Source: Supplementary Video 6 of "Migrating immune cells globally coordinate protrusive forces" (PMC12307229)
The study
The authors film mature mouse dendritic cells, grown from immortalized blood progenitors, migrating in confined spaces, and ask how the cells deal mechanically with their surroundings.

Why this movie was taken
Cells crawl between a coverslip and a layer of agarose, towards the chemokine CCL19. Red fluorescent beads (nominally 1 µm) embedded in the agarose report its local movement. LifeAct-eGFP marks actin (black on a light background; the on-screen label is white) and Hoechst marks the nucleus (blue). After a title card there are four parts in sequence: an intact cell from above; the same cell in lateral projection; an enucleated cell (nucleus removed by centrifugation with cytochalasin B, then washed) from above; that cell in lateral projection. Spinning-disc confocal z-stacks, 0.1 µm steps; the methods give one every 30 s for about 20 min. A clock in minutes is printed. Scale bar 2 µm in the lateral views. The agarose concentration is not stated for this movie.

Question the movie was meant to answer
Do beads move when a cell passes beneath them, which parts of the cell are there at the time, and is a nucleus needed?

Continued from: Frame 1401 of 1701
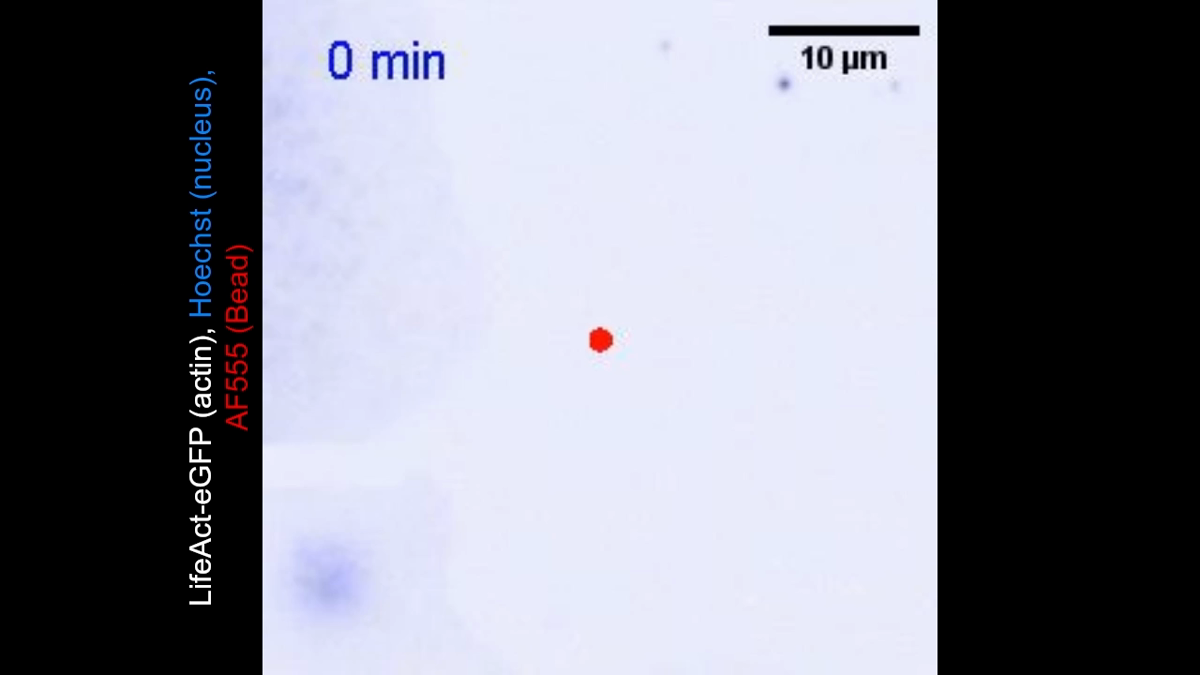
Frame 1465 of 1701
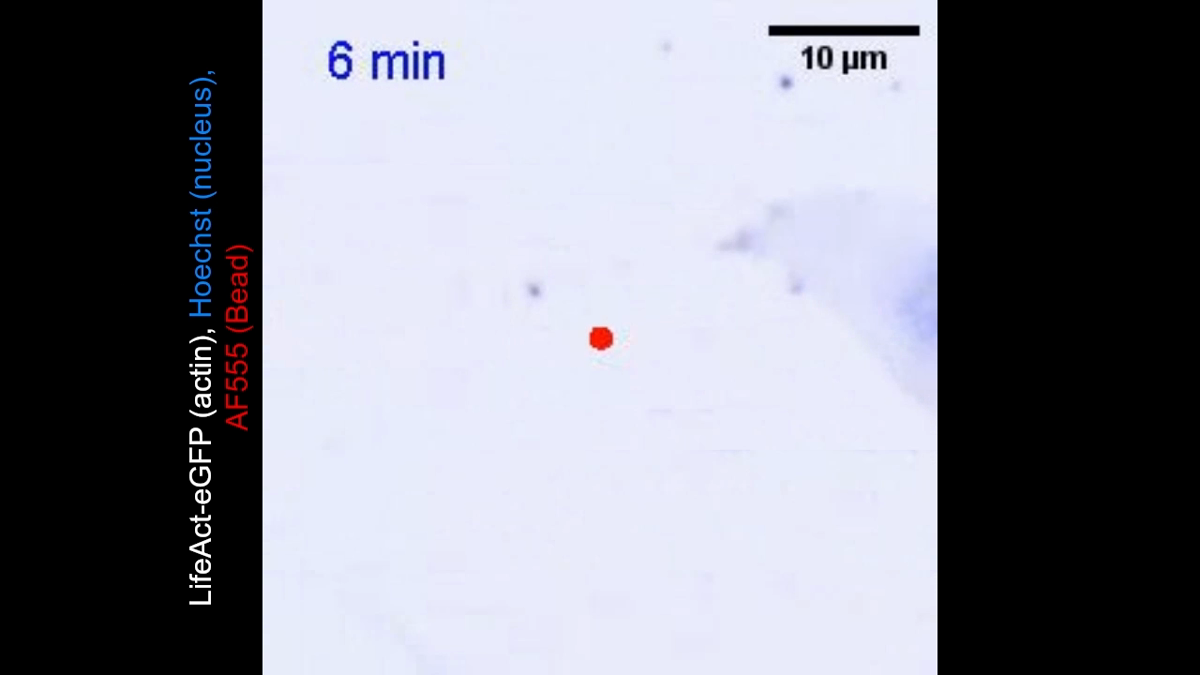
The dendritic cell crosses under the bead quickly and rearranges its central actin as it goes. The lamellipodium reaches the bead within the first minute, with a faint actin-enriched band sweeping past about 1 min. At 2-3 min the densest LifeAct still lies inside a diffuse Hoechst-like patch in the cell body. By about 3-4 min a broad pool has formed ahead of that patch, passes the bead, and leads it by roughly 5-8 µm, restoring the order seen in the intact cell. The bead lies over cell-free gel by about 5 min.

The patch keeps enucleation uncertain. It is about 9 µm across, smaller than the intact cell's 12-14 µm nucleus, has no sharp rim, and overlaps dense LifeAct that the intact nucleus appeared to exclude. That fits residual dye or a thick cell body, but a small or partly covered nucleus is not excluded, so passage here does not show that the nucleus is dispensable.

A narrow waist between sheet and body suggests contraction pulling the body forward. LifeAct foci ride along the retracting rear, and one stops at about 5 min and stays behind, probably shed with a membrane attachment.

The bead stays within about 0.2 µm sideways, unlike the intact cell's 1 µm shift. That does not exclude lifting, because this view hides height. The neighbour's diffuse body fades by 4 min, leaving its identity unresolved.

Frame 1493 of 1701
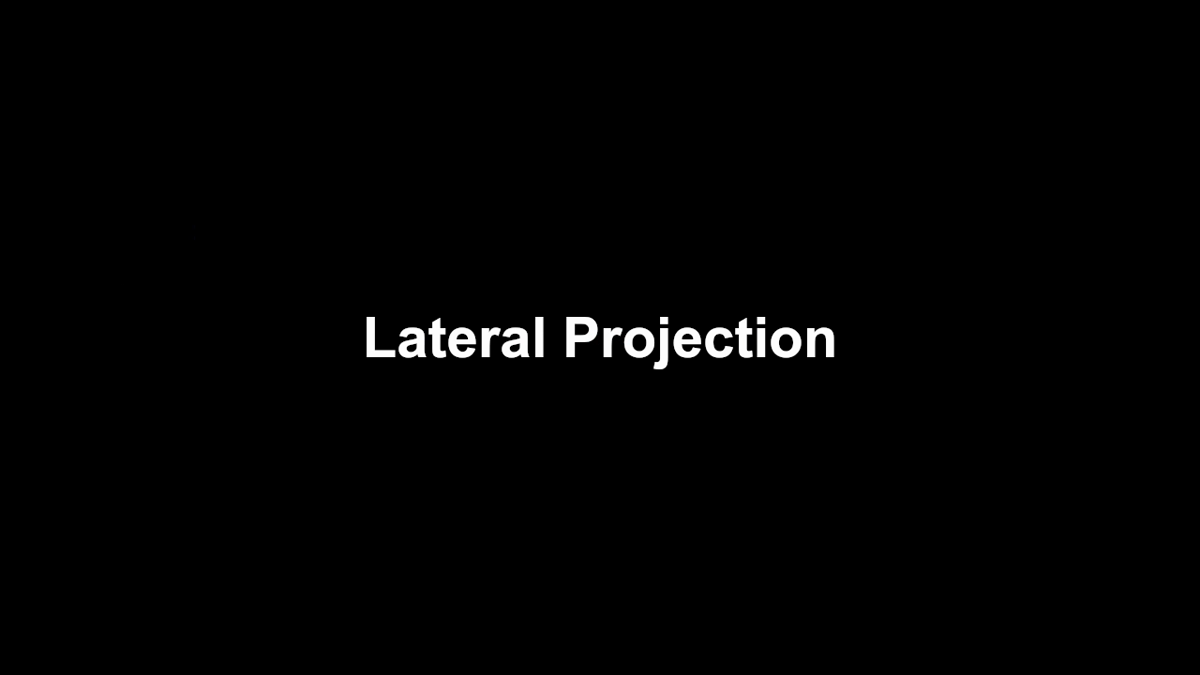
The dendritic cell draws its rear out from under the gel and leaves the field, while the bead holds its sideways position, giving no sign of lateral recoil. One LifeAct focus on the trailing margin covers roughly 6 µm over the first step, then about 2.6 and at most 1.5 µm over the next two similar steps, and from about 8 min it stays fixed as the margin moves on. The slowing therefore belongs to the focus as well as to the rear. It probably formed as actin gathered at a tip retracting under myosin II tension, then was left behind at an attachment, like the spot near the bead that had also travelled with the rear before it stopped.

The Hoechst-like patch exits before its identity can be settled. The title card now announces the side view, which should show whether it is a compact body like the intact cell's nucleus or only a faint tint. If actin carries the load, the bead should rise as the pool arrives, before the patch, and sink once the rear clears it.

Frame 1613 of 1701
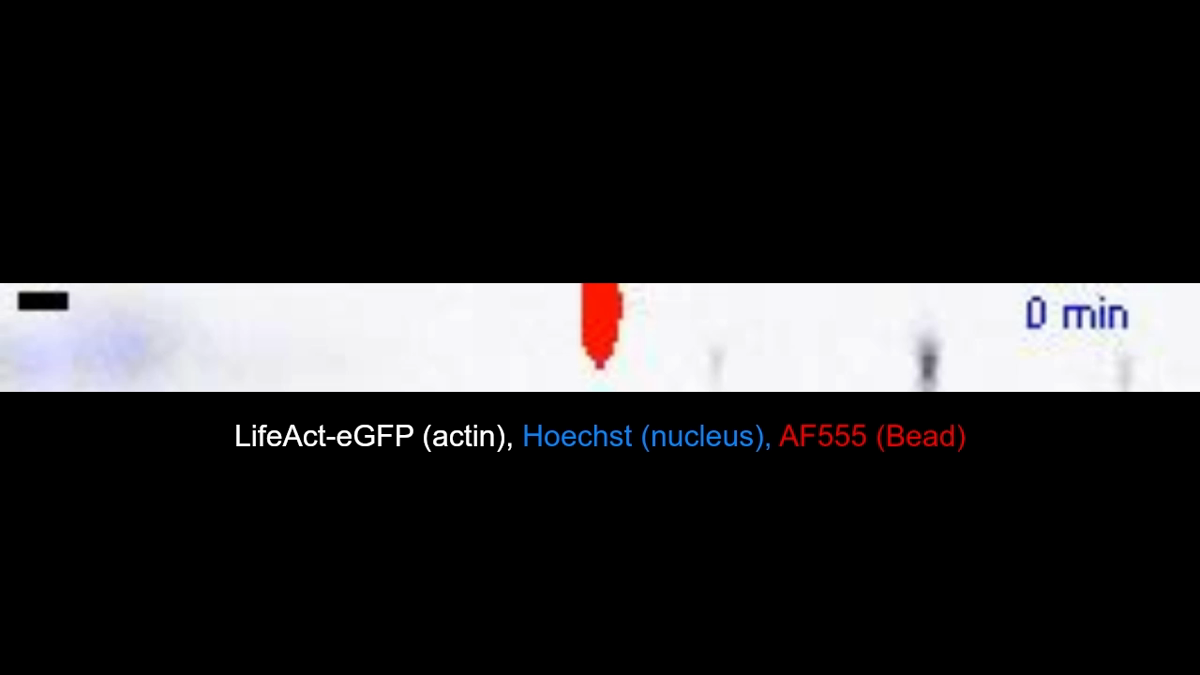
The dendritic cell has not yet loaded the gel: no dense actin pool lies near the bead, and its thin front is at most a trace of LifeAct, so this height is the unloaded reference. The bead's top is cut off by the recorded volume, so any lift must be read from its lower tip, now roughly 1 µm above the bottom of the view.

A faint Hoechst-like haze starts about 17 µm behind the bead. From above at 0 min the migrating cell's own body was still out of view, and the only tinted body stood at about that distance, in the neighbour off to the side. The projection stacks cells, so this haze is most likely the neighbour's diffuse body and says nothing yet about enucleation of the cell under test.

Beyond the bead, LifeAct puncta sit low, near the coverslip, with no visible sheet joining them. They are probably actin-rich remnants or rear attachments of an earlier cell. Any rise should therefore be timed against the incoming pool, not these spots.

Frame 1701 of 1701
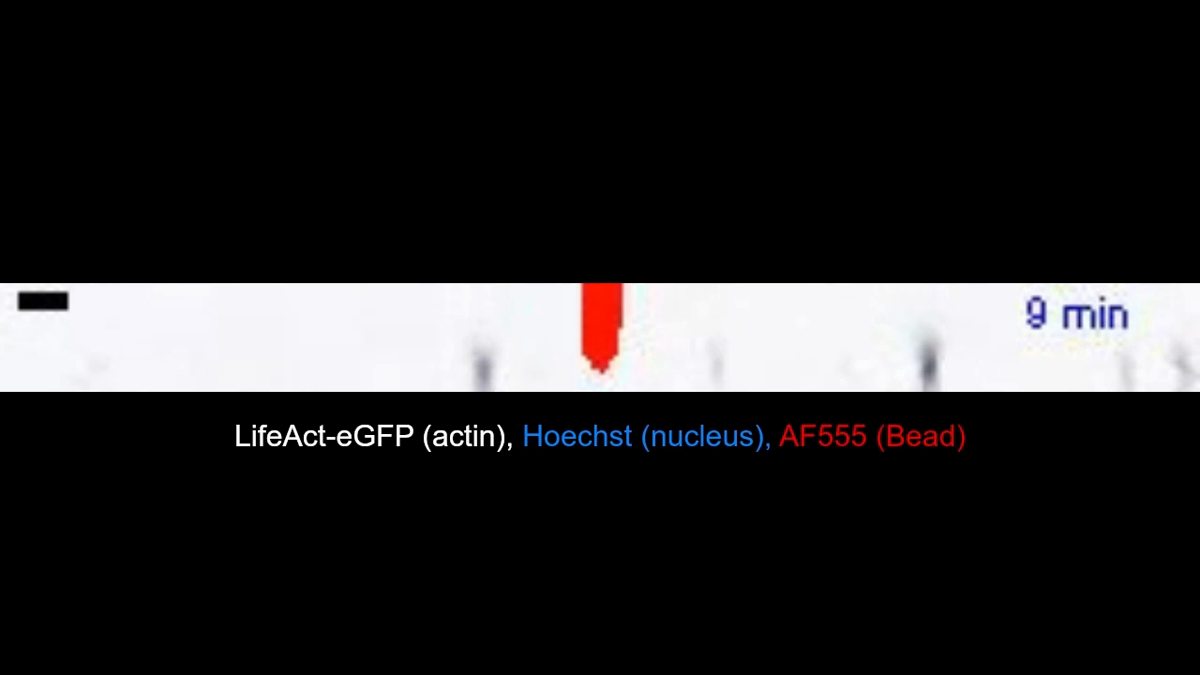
The dendritic cell lifts the agarose as its thin front arrives and lets it spring back once its body has gone, even though this cell is meant to lack a nucleus. The bead's lower tip starts up as the front reaches it and is about 0.9 µm higher by 1 min, when only diffuse LifeAct lies beneath; the view from above shows an actin-enriched band crossing the sheet there. The tip is still at that height early in minute 3, with the dense pool roughly 12 µm behind, and stays there while the pool passes between 3 and 4 min. The pool therefore adds no measurable lift here, though it may hold the gel up. The tip sinks as the Hoechst-like haze moves on after 4 min, is near baseline by 5-6 min and stays there to 9 min. LifeAct foci keep their height, arguing against focus drift.

The vertical strain is therefore largely elastic, and lift does not need a nucleus directly below. Actin in the front probably pushes the gel, though the approaching body could bend it at a distance. The haze overlaps the pool without a clear nuclear outline, so enucleation is still unproven here. Foci persisting after passage are probably substrate-bound remnants.

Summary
Dendritic cells under agarose make room by pushing the gel up from within, and the gel comes down again after they pass. A thin lamellipodium leads, a dense central actin pool follows, then the nucleus, then a rear retracting with tapered strands, probably under myosin II tension. Seen from above, the intact cell's pool passes the bead at 9-11 min and its nucleus around 13 min; the bead shifts forward about 1 µm and does not return by 22 min. The lateral projection replays the same stacks with a clock about three times faster. Measured from the cell's lower boundary, because focus drifts, the bead rises at most 0.3 µm under lamellipodium alone (14-19 min), reaches about 0.9 µm by 29 min among actin puncta and peaks near 1.4 µm over the pool (34-35 min). It gets no further clear lift from the nucleus (38-43 min) and falls fastest by 48 min; drift hides whether recovery is complete. The cell presented as enucleated has passed by 5-6 min, its pool crossing the bead at 3-4 min. From the side, the bead's lower tip rises about 0.9 µm by 1 min and is near baseline by 5-6 min, with stable reference foci. Actin polymerizing against the gel is the probable force source; no force was measured.

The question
Partly answered. Beads move as cells pass: the intact cell lifts one and lets it down (frames 769-1205), and the presumed enucleated cell repeats this (frames 1613-1701). The intact cell's lift begins weakly over the lamellipodium, grows as puncta arrive, peaks over the pool and precedes the nucleus, so a nucleus directly beneath is not needed. The title's claim for the pool (frame 1) is partly supported: in the intact cell about a third of the lift is added as the pool passes, and it could also bend the gel ahead of it, but in the second cell the full lift precedes the pool. Whether a nucleus is needed at all stays open, because a diffuse Hoechst-like patch travels with the second cell (frame 1465), although it is smaller than the intact nucleus, has no sharp rim and overlaps dense actin. The paper's Dock8-deficient cell (Supplementary Video 11) is a useful contrast: no dense pool leads its nucleus, and its bead rises mainly as the nucleus arrives. A nucleus-containing body can thus probably lift the gel when actin has not done so first. There is one bead per condition and no actin perturbation during passage.

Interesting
1. Lift starts before the main pool in both cells. Small actin foci or an actin-rich band in the front may push locally, or the gel may bend ahead of the thick body. Early timing is fairly certain, the cause is not. Dense beads at several depths would map the strain; WASp- or Arp2/3-deficient cells would test the foci. In zebrafish neutrophils a WASP- and Cdc42-dependent central actin network ahead of the nucleus-containing body pushes neighbouring cells apart (PMC12889812).

2. The pool leads the nucleus in the intact cell and in its neighbour (21-22 min from above). In the second experiment dense actin starts inside the Hoechst-like patch and moves ahead of it at about 3 min. It may be a compartment rebuilt to open space for the bulky body. The order is clear, the function a guess. Photobleaching the pool would test turnover; local inhibition of actin assembly would show whether the nucleus then stalls.

3. LifeAct foci stay fixed: one while the intact cell's nucleus slides past (frames 1205-1273), others that ride on the second cell's rear, then stop and remain in cleared gel (frames 1465-1493). They may be substrate attachments and shed remnants. Immobility is fairly certain, identity is not. Membrane dye with talin or vinculin staining, and integrin-deficient cells, would tell.

